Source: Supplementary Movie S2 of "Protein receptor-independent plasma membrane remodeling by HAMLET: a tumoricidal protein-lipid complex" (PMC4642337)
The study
The authors test how HAMLET, a complex of partially unfolded human alpha-lactalbumin (HLA) and oleic acid that kills tumour cells, acts on membranes, using synthetic lipid vesicles and cultured cells.

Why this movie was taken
It belongs to the experiments in which the separate components of HAMLET are given to giant unilamellar vesicles (GUVs); here it is the protein, HLA, without oleic acid (30 µM according to the methods). There are no cells. The GUVs are made of one phospholipid, POPC, with sucrose solution inside and an osmotically balanced glucose solution outside. Red is most likely the lipid dye rhodamine-DOPE (1-2 mol%), which marks the membrane; HLA is not described as labelled. Single panel, spinning disc confocal fluorescence. The printed clock runs from 00:00:00 to 00:04:41, read as hours:minutes:seconds; whether zero is the moment HLA was added is not stated. The length of the scale bar is not stated for the movie.

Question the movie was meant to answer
What, if anything, happens to the shape and membrane of the vesicles when they are exposed to HLA alone?

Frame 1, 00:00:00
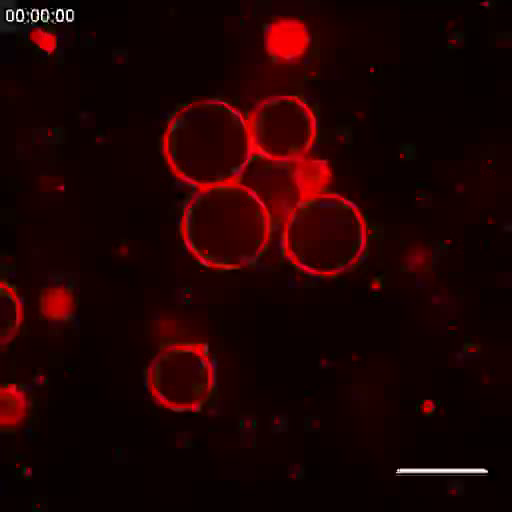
Each giant vesicle here is a bare membrane: a single-lipid POPC bilayer, fluid at room temperature, closed around a sucrose solution. It has no cytoskeleton, receptors or metabolism, so its shape depends only on bilayer area, enclosed volume, tension and bending stiffness. Sucrose inside and glucose outside are osmotically matched, so water should have little net drive to swell or shrink it. The experiment asks whether HLA, without oleic acid, can disturb this balance. A protein that inserted into the outer leaflet could add area or curvature and cause undulations, buds or tubes, while one that bound weakly should leave the vesicle round. HLA itself is unseen, so any action must be read from the lipid, probably marked by rhodamine-DOPE.

At clock zero the membranes look intact and at least mildly taut. Four large vesicles sit in a cluster, each with a smooth, nearly circular outline and a dark lumen, and they stay round where they touch, which argues against strong adhesion. A lipid-rich body lies between two of them, and a lone vesicle nearby carries small lipid deposits on its rim. These are probably leftovers of vesicle formation, but HLA may already be present, so this frame is a reference rather than a proven untreated state.

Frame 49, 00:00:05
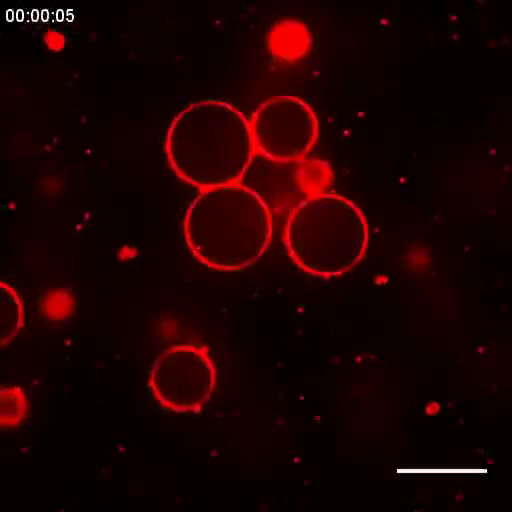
The vesicles hold their shape over these five seconds, so the bilayers show no response to HLA yet. All four clustered vesicles keep smooth, round outlines and the same size, with no bud, tube or rupture. A floppy vesicle with spare membrane would usually show visible thermal undulations within seconds. Their absence supports the earlier reading that tension is holding the membranes smooth. If HLA has arrived, it has not added enough area or curvature to overcome that tension, but five seconds is too short to rule out slow binding.

The cluster and the lone vesicle shift together by a small amount near the end, which points to flow or stage drift. Small lipid particles around them change position, probably by Brownian motion and flow. The deposits on the lone vesicle's rim look more distinct now, but image compression blurred the first frame, so this is not evidence of budding. The body within the cluster now looks more like a small vesicle with a paler centre than a solid lipid lump.

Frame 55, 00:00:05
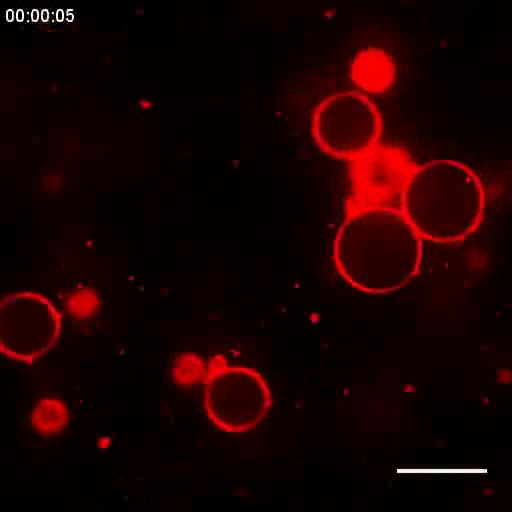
The bilayers stay round, taut and closed while a sudden flow moves and rearranges the vesicles, so the change is in their positions rather than their membranes. In about half a second the clustered vesicles travel roughly one to two large-vesicle diameters. Identifiable vesicles shift the same general way but by different distances, which favours flow over the pure stage drift suggested earlier, although a stage movement could add to it. The frames are evenly spaced at about a tenth of a second, so this is a real burst of movement rather than a gap in recording; it could come from fluid added to the chamber, but nothing in the movie shows that.

The cluster now has three large vesicles in focus instead of four, around a broad, diffuse lipid-rich mass. The fourth was probably carried out of the optical section, and the mass may be caps of vesicles lying above or below the plane; rupture was not seen but cannot be excluded yet. The three in focus match three of the starting vesicles in size. The lone vesicle's rim is now mostly smooth, with small lipid bodies to one side, probably because it turned or the section shifted. None of this demonstrates budding or another HLA effect.

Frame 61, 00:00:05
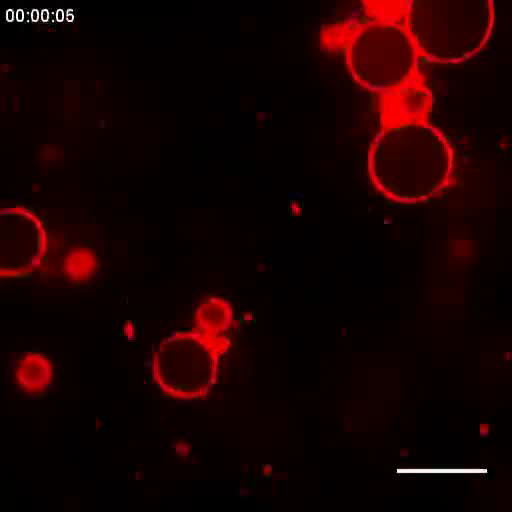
The POPC vesicles keep their spherical, closed shape while fluid motion carries and turns them, so HLA shows no visible effect on the bilayer. The identifiable large vesicles keep smooth outlines and nearly the same diameters, with no tube, bud, collapse or swelling. This suggests that their area-to-volume balance and tension are little changed.

The cluster and the lone vesicle have moved in partly different directions, which strengthens flow over stage drift. The lone vesicle's small companions have swung from one side to the other yet stay beside it, as if the group rotated together, probably held by residual lipid. One companion now shows a dark lumen, so it is a small vesicle rather than a solid deposit; a different optical section could reveal this without new budding.

The cluster turns over as it moves. The lowest vesicle now matches in size the slightly smaller large vesicle that lay at the cluster's side, so the former lowest one has probably swung upward or out of focus. The lipid-rich mass between vesicles persists and encloses a small dark lumen, probably another vesicle. All this happens in about six tenths of a second, far too fast for diffusion of objects this large, so flow must drive it.

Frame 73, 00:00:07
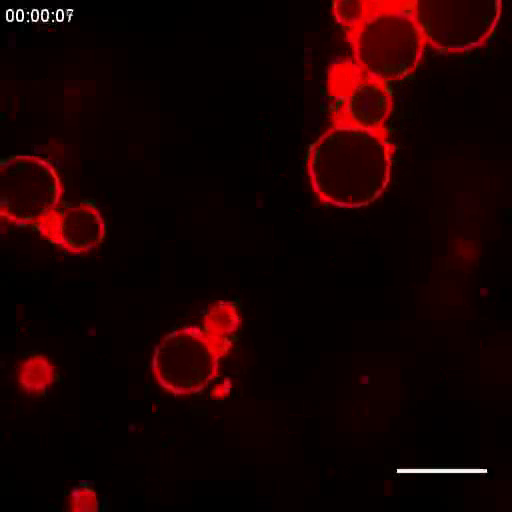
The POPC bilayers remain closed and round while fluid motion bends the vesicle chain, so HLA still has no visible effect. The lowest large vesicle swings sideways beneath its neighbour, mostly in the first second, without changing diameter. It stays joined to the chain through a small vesicle and lipid-rich material, probably a flexible link of residual membrane.

That small vesicle, and another beside the partly visible vesicle, now show wider rims and clear lumens. Movement of their equators into the optical section explains this better than swelling: the large vesicles do not grow, and the separate small vesicle changes the opposite way, from a ring to a fuller disc. The clear rim in the chain supports the earlier guess that the lipid-rich mass held a vesicle.

A lipid particle now close to the lone vesicle approached from a distance, so it is not a shed bud. The lone vesicle itself barely moves, consistent with uneven flow or weak attachment to the chamber.

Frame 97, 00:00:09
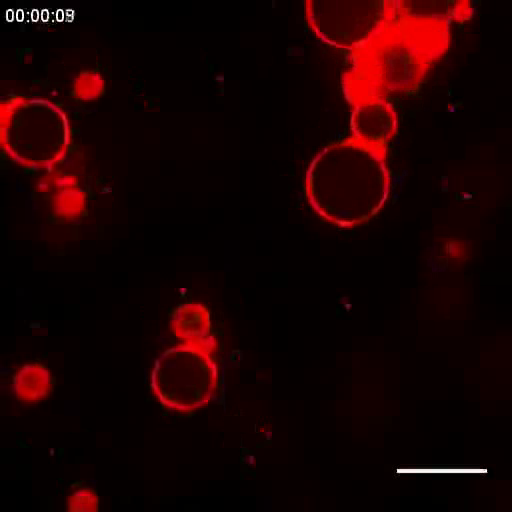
The POPC bilayers again keep their closed, round shape as shifting flow carries them, so HLA still shows no visible effect. The chain is swept out of view and then drifts back, while its lowest large vesicle keeps nearly the same diameter and a smooth rim. Its joint with the small vesicle and lipid-rich bridge survives the reversal, which supports the flexible link. The lone vesicle also reverses direction, weakening the earlier idea that it is attached to the chamber; its companion stays close and swings above it.

A small vesicle newly in view above the partly visible one passes from a faint disc to a clear ring and back to a filled disc, probably as it crosses the optical section. The partly visible vesicle's ring-shaped companion likewise becomes a disc, without evidence of filling or collapse. Higher in the chain, the neighbouring large vesicle is no longer clearly identifiable; a blurred mass with a darker centre suggests turning out of plane, but not rupture.

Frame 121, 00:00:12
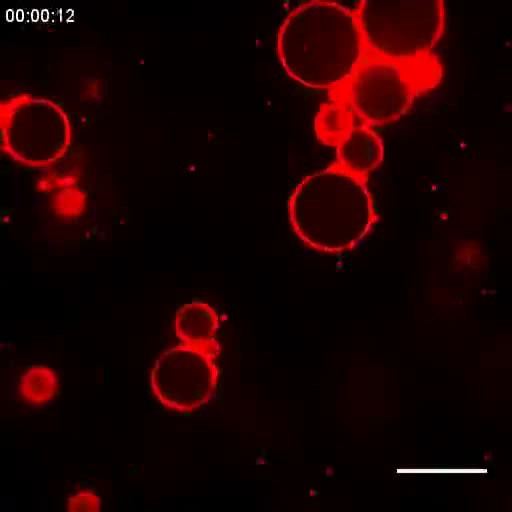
The POPC bilayers stay closed and round as the flow dies down, so HLA still causes no visible collapse, swelling or tubulation. The chain drifts back into view, quickly at first, then almost stops by about 11 seconds. Its lowest large vesicle keeps its diameter and its joint to the small vesicle.

Two large vesicles return at the top with smooth rims. The blurred mass below them resolves into a vesicle with a dark lumen and a smaller, thick-rimmed one beside it. With the lowest one, these three large vesicles match three of the starting cluster in diameter within about 3%, and the resolving mass is in the right place for the fourth, smaller member. All four starting vesicles therefore probably survived the flow, which makes rupture unlikely. The lone vesicle's companion likewise becomes a clear ring, probably as its equator enters the section, while its large partner is unchanged.

One detail needs watching: the lowest large vesicle now carries a few small lipid spots on its rim. They appear while it moves and then stay in place without lengthening, so they are probably deposits rotated into view or particles that stuck, although tiny HLA-induced buds cannot be excluded.

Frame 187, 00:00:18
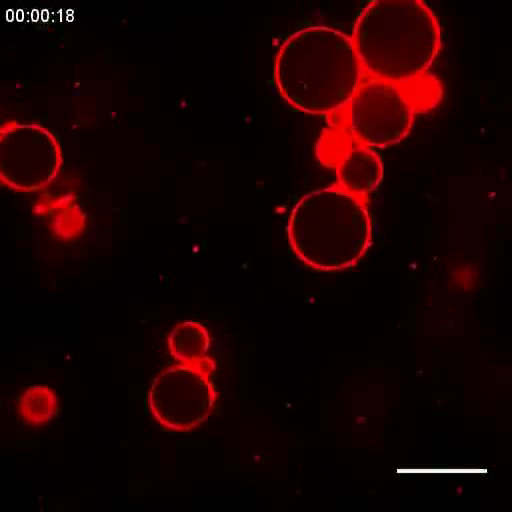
The POPC bilayers keep their area and enclosed volume as the surrounding fluid quietens, so HLA still has no visible effect on their shape. The chain creeps until about 17 seconds; then, from about 18 seconds, all the vesicles move the same way by equal distances, which fits a stage movement better than flow. The large vesicles keep their diameters and smooth rims, and the lipid-rich joint holds.

The thick-rimmed small vesicle in the chain becomes a filled disc within the first second, while the lipid body between the lone vesicle and its companion opens into a tiny ring. Slight turning or a change of focal height probably explains both, since neither small vesicle's partners change size.

The lipid spots on the lowest large vesicle neither lengthen nor multiply and are fainter by 18 seconds, which weakens the possibility of growing HLA-induced buds. A lipid particle hovers beside this vesicle without attaching; it first appeared away from the rim, so shedding is unlikely.

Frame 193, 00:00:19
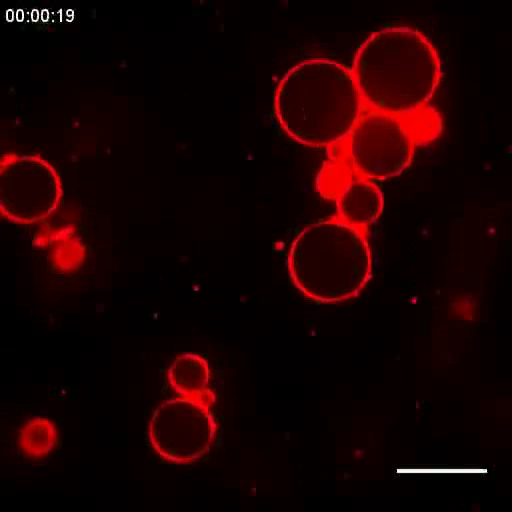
The POPC vesicles keep their shape and their places relative to one another, so HLA still has no visible effect on the bilayers. The chain, the lone vesicle with its companion, and the separate small vesicles all shift by nearly the same distance, whatever their size. This continues the movement that began at about 18 seconds and favours stage repositioning over flow. The small lipid particles make the same shift plus individual steps that mostly point the same way, so a weak current still carries them past the vesicles, with Brownian motion adding scatter. The large vesicles resist that current, probably because they have settled on the chamber floor, since sucrose makes them denser than the glucose outside.

The shift brings the topmost large vesicle fully into view: it is closed and round, with a smooth rim. The filled small vesicles stay filled and the ring-shaped ones keep clear lumens, so the focal plane has hardly changed. The few spots on the lowest large vesicle persist without growing, which suits stuck deposits better than developing buds.

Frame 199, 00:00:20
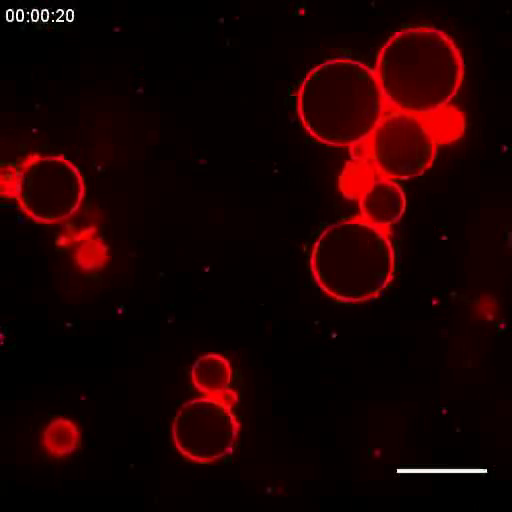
The bilayers again keep their area, volume and tension, so HLA has produced no visible response by 20 seconds. Every vesicle, large or small, makes one sideways step of equal length and then stops, with contacts and joints unchanged. This supports the stage-repositioning explanation, because flow would hardly move differently sized and differently attached vesicles identically. The step also brings the large vesicle at the edge of the view fully into sight: it is closed and round, with small lipid bodies gathered against its far side that were already there but out of view.

Only the small lipid particles change their relative positions. On average they drift at right angles to the step, so a weak current still runs past the vesicles, with Brownian motion adding scatter. The one hovering beside the lowest large vesicle fades, probably by leaving the focal plane, and another now sits close to the rim of a large vesicle higher in the cluster. A spot newly visible on the lone vesicle's lower rim is probably another such particle, though a tiny bud cannot be excluded unless it stays without growing.

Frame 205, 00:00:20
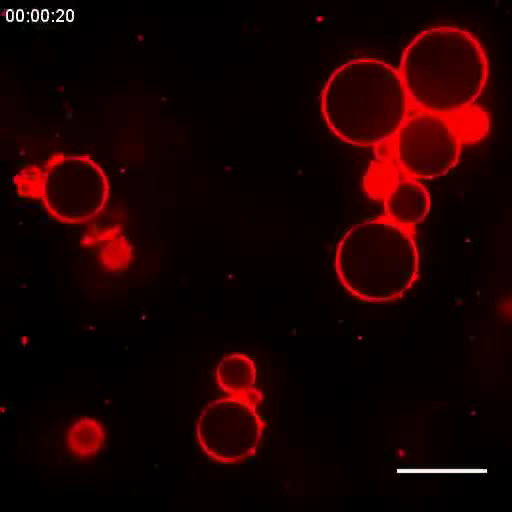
The POPC bilayers still hold their round shape and their joints, with no visible response to HLA. All the vesicles make another sideways step of equal length, so the stage was probably moved again; the clock has not advanced.

Relative to the vesicles, most of the small lipid particles move the same way by varying amounts, mostly more in the upper and left parts of the view. Brownian motion alone would scatter them, so a weak residual flow probably contributes, moving past vesicles that have settled.

The particle beside the rim of the large cluster vesicle is no longer there, so it was a passing particle rather than a bud. The spot on the lone vesicle's lower rim travels with it without growing, which favours a stuck deposit, though the interval is too short to settle this. The lipid bodies on the far side of the large vesicle away from the cluster are now fully in view and enclose tiny dark lumens, so they are probably small vesicles left from formation.

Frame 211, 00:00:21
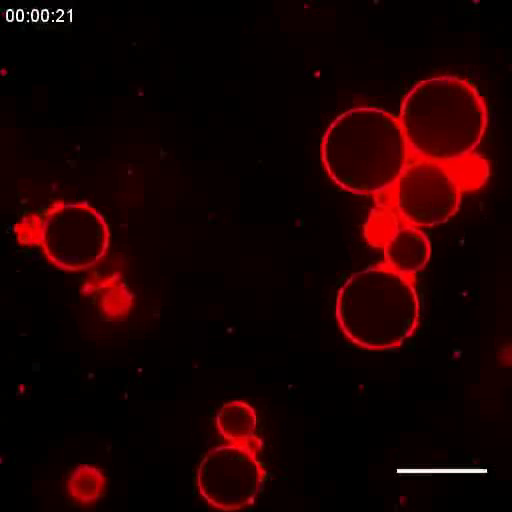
The POPC bilayers keep their round shape, area and joints through 21 seconds, so HLA still causes no visible response. Every vesicle, whether in the cluster, paired or alone, makes one more step of equal length with all contacts preserved, which again points to the stage being repositioned.

Many small lipid particles overshoot this step in the same direction, by more in the upper part of the view, while several in the lower part move almost exactly with the vesicles. That repeats the pattern of the previous step and supports a weak, uneven residual flow passing vesicles that have probably settled, with Brownian motion adding scatter.

The spots on the lowest large cluster vesicle and on the lone vesicle's rim travel with their membranes without lengthening or multiplying, which again suits stuck deposits better than growing buds. The tiny vesicles clinging to the large vesicle away from the cluster look less distinct, probably from blur during the step rather than from collapse, since their host is unchanged.

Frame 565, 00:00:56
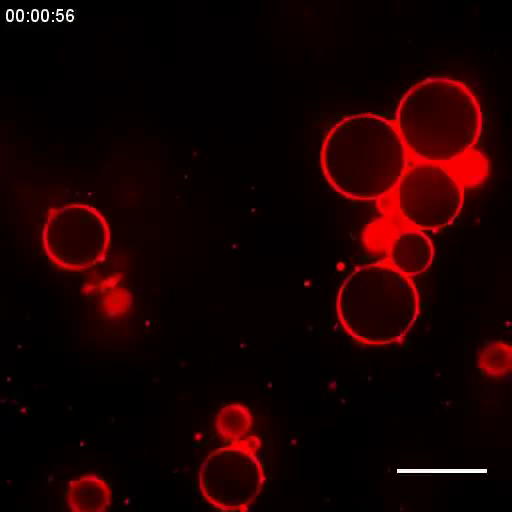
The POPC bilayers keep their area and enclosed volume through this first long quiet stretch, so HLA still has no visible effect by 56 seconds. The large vesicles keep their diameters within about 2% and their rims round. The fluid is not yet still: free particles drift steadily from the cluster's top toward its lowest vesicle, about one large-vesicle diameter every 12 to 20 seconds, while the vesicles stay almost in place. Meanwhile the chain folds, its lowest vesicle and the large one near its top closing by about 15% of a diameter by 52 seconds. The upper one rolls around its neighbour without losing contact, as flexible lipid joints would allow.

Lipid bodies slide along the lowest vesicle's membrane. Two gather on opposite sides of its lower rim from about 34 seconds, creep toward the bottom and fade by about 56 to 60 seconds. Bodies held to a fluid bilayer would slide like this; they form no tube, but where they came from is not seen. A lipid particle also wanders inside an upper cluster vesicle at about 30 to 49 seconds, and another appears inside the lowest at about 49 to 55 seconds, both probably trapped during formation.

The tiny vesicles beside the isolated large vesicle fade by about 33 seconds, a gap opening between one and the rim, so "clinging" overstated their attachment. Small vesicles elsewhere switch between ring and disc in opposite directions, again suggesting focal changes.

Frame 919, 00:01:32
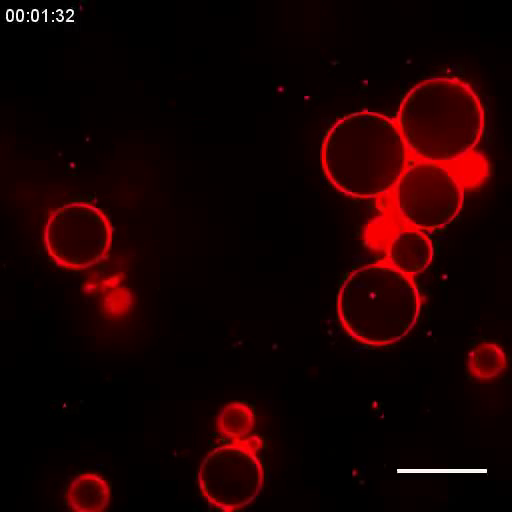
The POPC bilayers keep their area and enclosed volume through 92 seconds, so HLA alone still causes no visible remodelling. The large vesicles keep their diameters and smooth rims, and the chain's lipid joints hold while the fold made earlier begins to open again slightly. The drift of free particles dies away by about 80 seconds, so the fluid is now nearly still. Dark lumens do not rule out leakage, because a lipid dye would not show a small pore that let sugar pass.

The best candidate for a bud is a lipid body on the outer rim of the lowest cluster vesicle. A faint haze beside the rim sharpens there at 75 to 77 seconds into a compact body, clearest at about 85 and weaker by 92. Haze that sharpens in place fits a body already held to the vesicle, moving into the optical section, better than a bud growing from the rim. It does not lengthen into a tube, though a small bud out of focus cannot be excluded.

A lipid particle also appears within this vesicle's outline from about 88 seconds, probably trapped at formation and diffusing into the section. The separate small vesicle beside the cluster drifts slightly toward it while the large ones stay put, so it probably remains free to move.

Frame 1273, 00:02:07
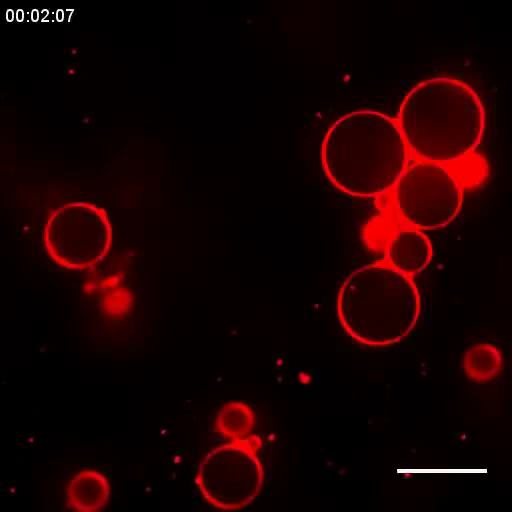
The POPC bilayers keep their area and enclosed volume through 127 seconds, so HLA alone still causes no visible remodelling. The large vesicles hold their diameters and smooth rims, and the lipid joints in the chain persist.

The bud candidate on the lowest cluster vesicle fades and is gone by about 109 seconds without forming a tube, which favours a passing particle. The small vesicle above it carries a spot on its rim from about 103 to 115 seconds, then loses it without shrinking. On the vesicle with the companion, a spot at the lower rim is followed by one on its side, perhaps the same particle sliding over the fluid membrane.

A particle reappears within the lowest cluster vesicle's outline from about 115 seconds, fainter and nearer the membrane, supporting cargo trapped at formation. More free particles are in view lower down, but no vesicle visibly sheds them, so drift into focus is likelier. The separate small vesicle creeps slightly closer to the cluster, still apparently unattached.

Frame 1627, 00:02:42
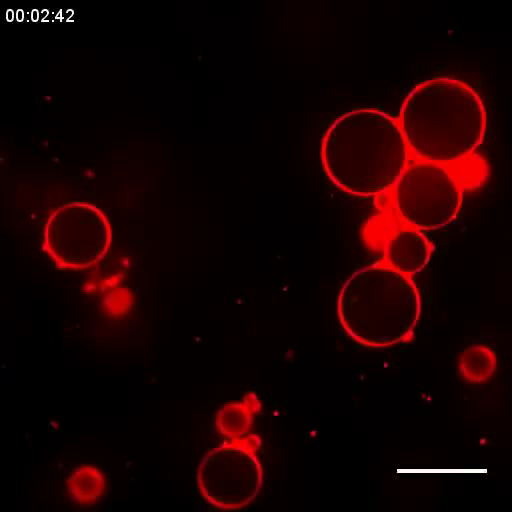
The large POPC bilayers keep their area and enclosed volume through 162 seconds, but more of them now carry small lipid bodies on their outer rims. The lowest cluster vesicle gains one opposite its joint: a haze beside the rim from about 136 seconds sharpens at 145 to 148 into a compact body that is still there at 162. As with the earlier body on this vesicle, haze that sharpens in place fits a held body entering the optical section better than a bud growing from the rim. The small vesicle above it gains another after a free particle hovers nearby, which favours capture over budding. A blurred body beside the companion vesicle sharpens from 145 seconds into a tiny ring and then two lobes, probably small vesicles drifting into focus. The isolated vesicle also has new spots on its rim, which slide along it.

None of these bodies lengthens into a tube. Unchanged host size is weak evidence against budding, because so small a bud would take very little area. HLA-induced budding out of focus, or HLA making membranes stickier, therefore remains possible.

The particle inside the lowest cluster vesicle returns at about 144 seconds and fades again by 162, still fitting trapped cargo.

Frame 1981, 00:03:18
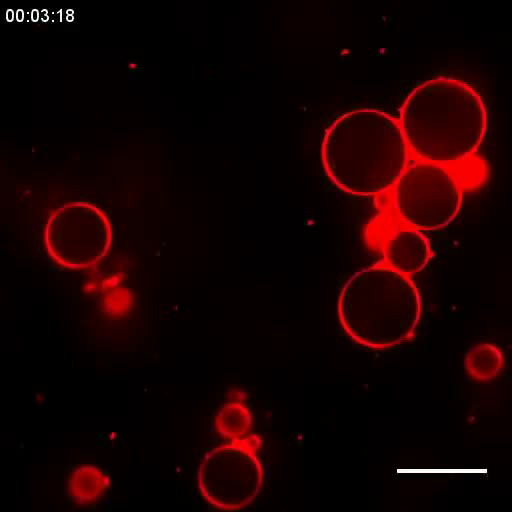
The large POPC bilayers still keep their area and enclosed volume through 198 seconds, and the lipid bodies on their rims turn over rather than build up, which weakens the case for progressive HLA-induced budding. The isolated vesicle loses both its rim spots, while the body on the lowest cluster vesicle persists for the whole interval and looks slightly smaller at the end. The one on the small vesicle above wanders along its host's rim at much the same size, without forming a tube. Meanwhile the separate small vesicle far from the cluster gains a body on its side from about 180 seconds, and faint specks dot the upper cluster rims. Landing, sliding and focal drift probably explain this exchange, though weak HLA-driven stickiness remains possible.

The particle inside the lowest vesicle brightens at about 174 seconds and then vanishes; another appears inside an upper cluster vesicle at about 186 to 192 seconds, fitting trapped cargo. The small vesicle beside the cluster now drifts away, so its earlier approach was probably wandering rather than attraction.

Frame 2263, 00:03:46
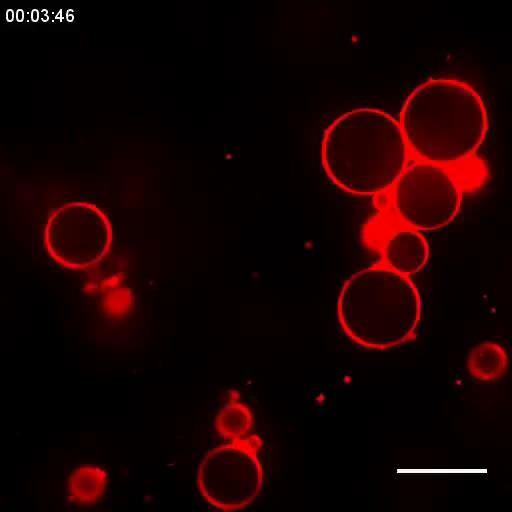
The large POPC bilayers keep their area and enclosed volume through 226 seconds, so HLA alone still causes no visible remodelling. The body on the lowest cluster vesicle nearly disappears twice at about 203 to 207 seconds, then returns at nearly the same place by 210 and stays clear to the end of the interval, a little dimmer by 226. A held body crossing the focal plane would flicker like this, so its smaller look at 198 seconds was probably defocus rather than shrinkage. It forms no tube, but its staying put leaves open whether it is a captured particle or a tiny attached bud.

The rim body on the small vesicle above slides down its side and is lost by 202 seconds while its host stays round; release or defocus could explain the loss. On the separate small vesicle far from the cluster, the side body gives way to a spot higher on the rim, perhaps the same body sliding over the fluid bilayer. The small vesicle beside the cluster drifts slightly farther away, supporting free wandering.

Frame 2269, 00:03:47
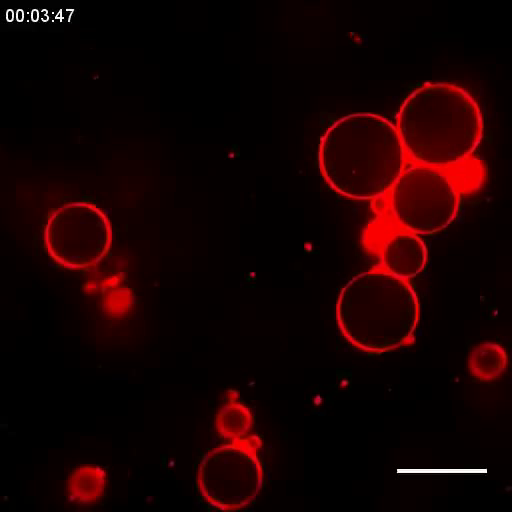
The linked POPC vesicles move as one unit over about a second, while their bilayers keep their area and enclosed volume, so HLA still has no visible effect. The whole cluster slides a short way and turns very slightly, its upper vesicles moving sideways more than the lowest, with diameters and contacts unchanged. The isolated vesicle, the companion pair and the separate small vesicles hardly move, which rules out stage repositioning this time. Weak local flow or a loosened contact with the chamber probably lets the cluster drift. If it has settled, as suggested earlier, it is only loosely held.

The body on the lowest cluster vesicle stays at the same spot, a little brighter, and travels with its host. That strengthens the reading of a held body, but cannot separate a stuck particle from a bud. Small spots on the upper rims also ride along without lengthening into tubes. A speck inside the upper large vesicle away from the outer edge comes into focus, again fitting trapped cargo.

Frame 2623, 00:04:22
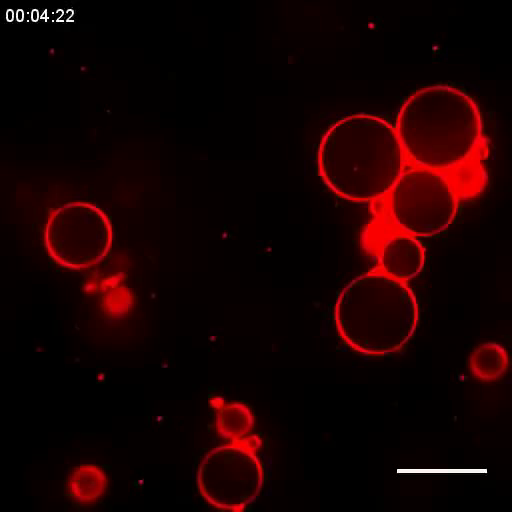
The large POPC bilayers keep their area and enclosed volume through 262 seconds, so HLA alone still causes no visible remodelling. The body on the lowest cluster vesicle slides a short way along the rim toward the bottom and fades at about 231 to 234 seconds. A faint haze stays beside the membrane there, so the body has probably slipped out of the optical section rather than left its host. The rim itself stays round and smooth.

A tiny ring appears beside the topmost cluster vesicle by 232 seconds and persists, while the adjoining lipid-rich mass develops a paler centre. Both probably came into focus as the cluster tilted slightly after its slide, since no bud is seen growing from the membrane.

The separate small vesicle far from the cluster gathers several rim spots by about 244 seconds, then loses most of them, and the small vesicle in the chain again carries a rim spot from about 250 seconds. The body on the companion swings to its shoulder, and a new one appears on its large partner's lower rim. This turnover, without tubes, still favours mobile particles, though weak HLA-driven stickiness cannot be excluded.

